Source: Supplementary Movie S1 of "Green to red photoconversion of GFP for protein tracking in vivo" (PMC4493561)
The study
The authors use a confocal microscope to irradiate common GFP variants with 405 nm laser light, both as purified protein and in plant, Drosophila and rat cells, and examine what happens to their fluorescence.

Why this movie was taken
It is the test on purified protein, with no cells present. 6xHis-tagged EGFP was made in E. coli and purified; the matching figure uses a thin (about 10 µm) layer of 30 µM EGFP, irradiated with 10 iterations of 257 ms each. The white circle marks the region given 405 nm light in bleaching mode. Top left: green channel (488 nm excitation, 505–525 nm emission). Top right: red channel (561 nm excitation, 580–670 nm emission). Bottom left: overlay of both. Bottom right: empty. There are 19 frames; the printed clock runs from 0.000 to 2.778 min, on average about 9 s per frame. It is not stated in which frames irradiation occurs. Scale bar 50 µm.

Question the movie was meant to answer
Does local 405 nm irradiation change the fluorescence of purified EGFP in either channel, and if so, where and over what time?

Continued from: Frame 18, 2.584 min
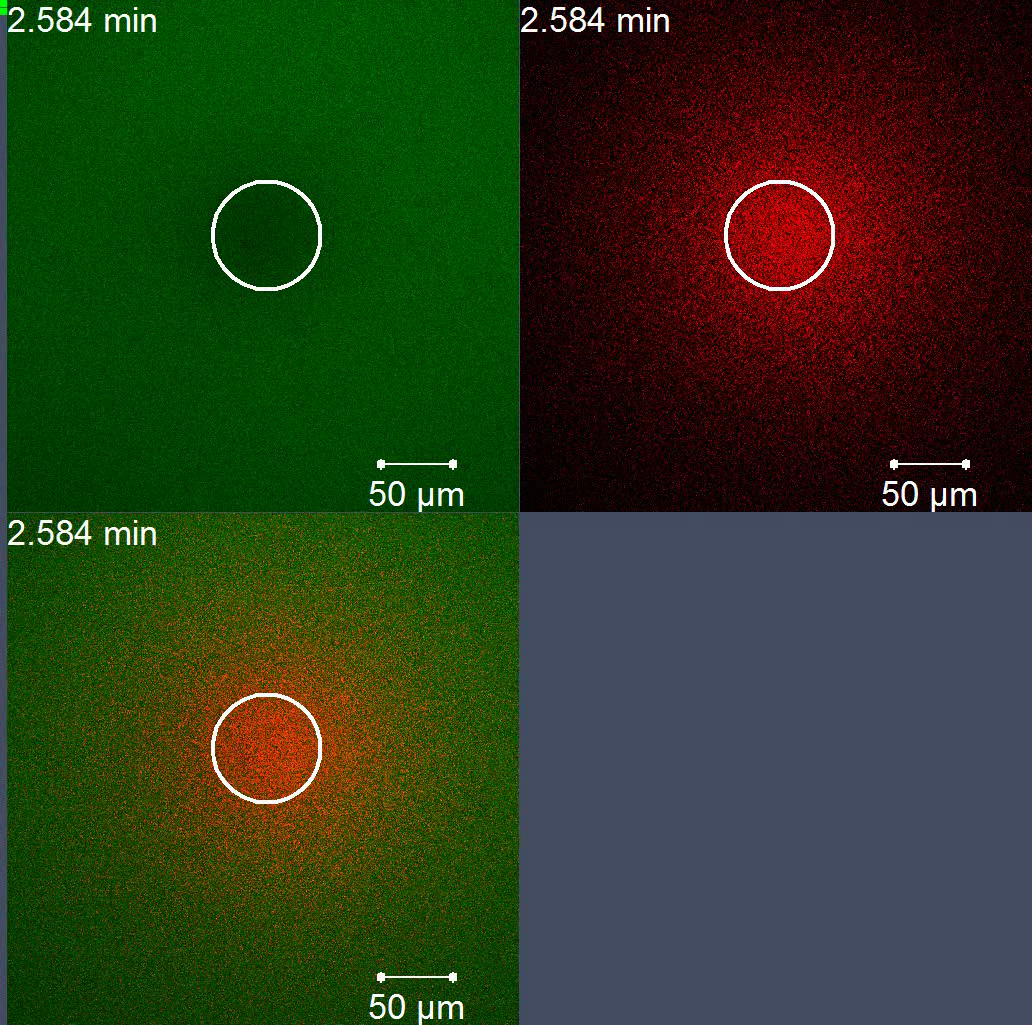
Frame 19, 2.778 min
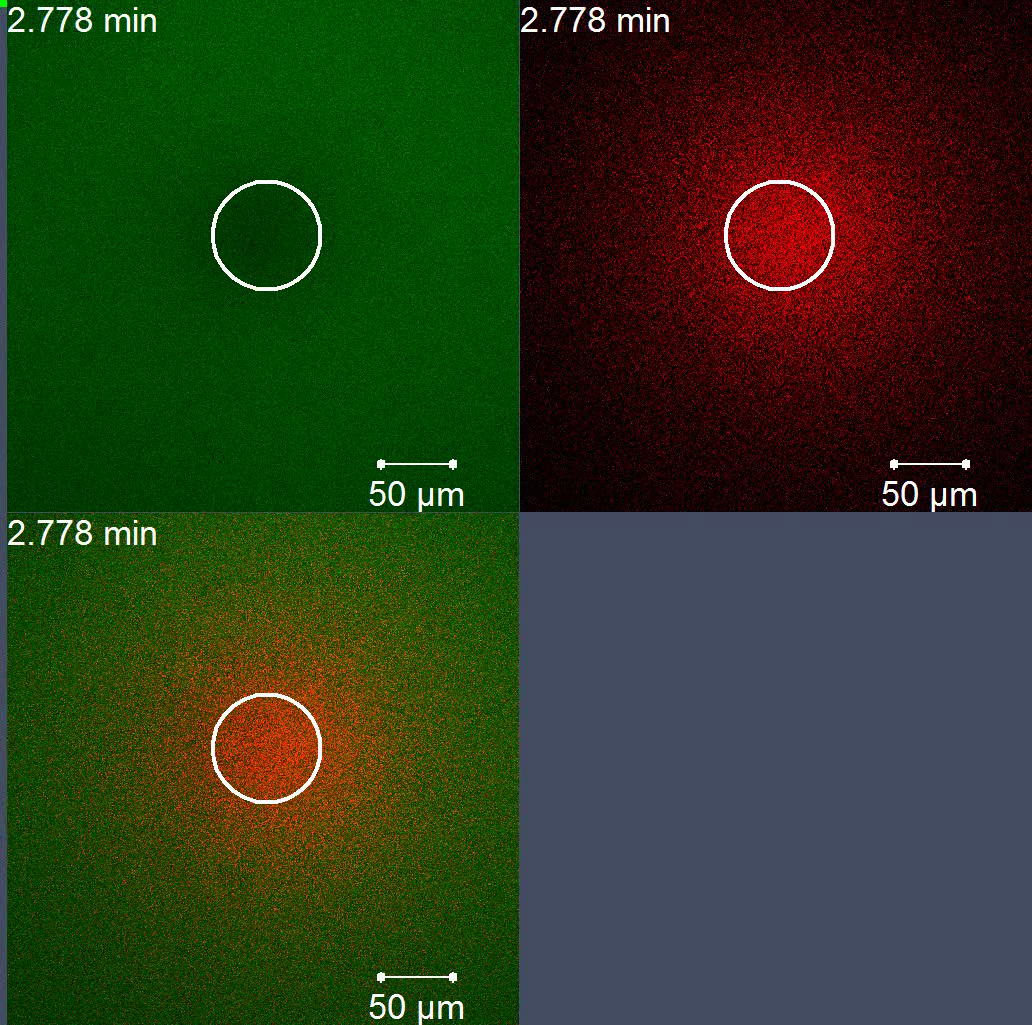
The red-emitting EGFP is still being replenished in the circle about as fast as it is lost. Over these 12 s, the signal excited at 561 nm holds steady there, and the halo keeps its shape. If production had stopped, free diffusion should have lowered the central peak noticeably even in this short time, so another round of conversion probably occurred; the scan before this one carries the event mark that goes with a dose.

The 505–525 nm dip also persists at the circle, now more than 40% below its starting level at the centre. Incoming EGFP would tend to erase it, so loss of ordinary green-emitting molecules must also be continuing.

Overall, the protein alone gains red emission and loses some green emission at the irradiated site. Red signal appears within one 12 s gap, climbs in the circle for about another 45 s to a near-plateau, and goes on spreading outward to the end. Green emission falls fastest at first and then declines slowly throughout. The red chromophore's chemistry, and how much of the green loss is conversion rather than bleaching or dark states, remain unresolved.

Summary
Purified EGFP forms a thin film in which each β-barrel carries its own chromophore and the molecules can probably diffuse. From 0.000 to 0.065 min the protein fluoresces evenly across the circle at 505–525 nm, with only a faint signal under 561 nm excitation, probably spill-over from ordinary EGFP. By 0.258 min, red-emitting EGFP has appeared, strongest in the circle, and ordinary green emission there has dimmed by about a quarter. The first 405 nm dose probably fell in that gap of about 12 s. Red emission in the circle then climbs to a near-plateau by about 1 min, while the halo spreads past 100 µm and keeps strengthening to 2.778 min. Green emission at the centre goes on falling slowly, to more than 40% below its start.

The simplest model is repeated local conversion balanced by outward diffusion, with untreated EGFP moving in. An event mark on every scan from 0.065 min supports repeated dosing: in two plant-cell movies of the same study, the same mark precedes each timed dose. Partial depletion of ordinary EGFP, and decay or bleaching of the red form, could help to flatten the plateau. Individual molecular movements are not visible, so this balance is inferred.

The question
Yes: purified EGFP changes in both channels. It gains red emission and partly loses green emission, both centred within about 10 µm of the middle of the irradiated circle. The change is absent at 0.065 min, present by 0.258 min and clear at 0.840 min. Red emission in the circle is near a plateau from about 1 min, with red signal extending well outside it.

The movie answers clearly whether and where fluorescence changes, and fairly well over what time, but only partly why. Dose times are inferred from the event marks, no unirradiated control is shown, and repeated 488 and 561 nm scanning continues throughout. The tight localisation nevertheless strongly favours 405 nm light as the cause. No cellular component is needed, but the chemistry remains unknown.

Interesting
1. Green emission keeps falling after red emission in the circle has levelled off, and it falls slightly even at the field edges. Bleached or dark EGFP may build up alongside the red form, or the red form may be destroyed about as fast as it is made. Confidence is low, because some of the dimming is shared by the whole film and could come from scanning or readout. An unirradiated film scanned in the same way, and green recovery after one dose in sealed droplets that block exchange, would test this.

2. The red peak stays at the circle despite expected diffusion. Repeated dosing is likeliest, but EGFP adsorbed to the glass could also hold signal there. Confidence in renewal is fairly high, given the event marks. Stopping the 405 nm light and following the decay, with passivated glass for comparison, would separate them.

3. The red halo reaches far beyond the circle, so the red form probably survives for tens of seconds and could serve as a diffusion tracer. Its spread is compatible with diffusion at tens of µm²/s, as expected for free EGFP. Confidence is moderate, since scattered light may add to it. One dose, repeated in a viscous buffer, should give a slower-spreading halo if diffusion dominates; total red signal would report its lifetime.

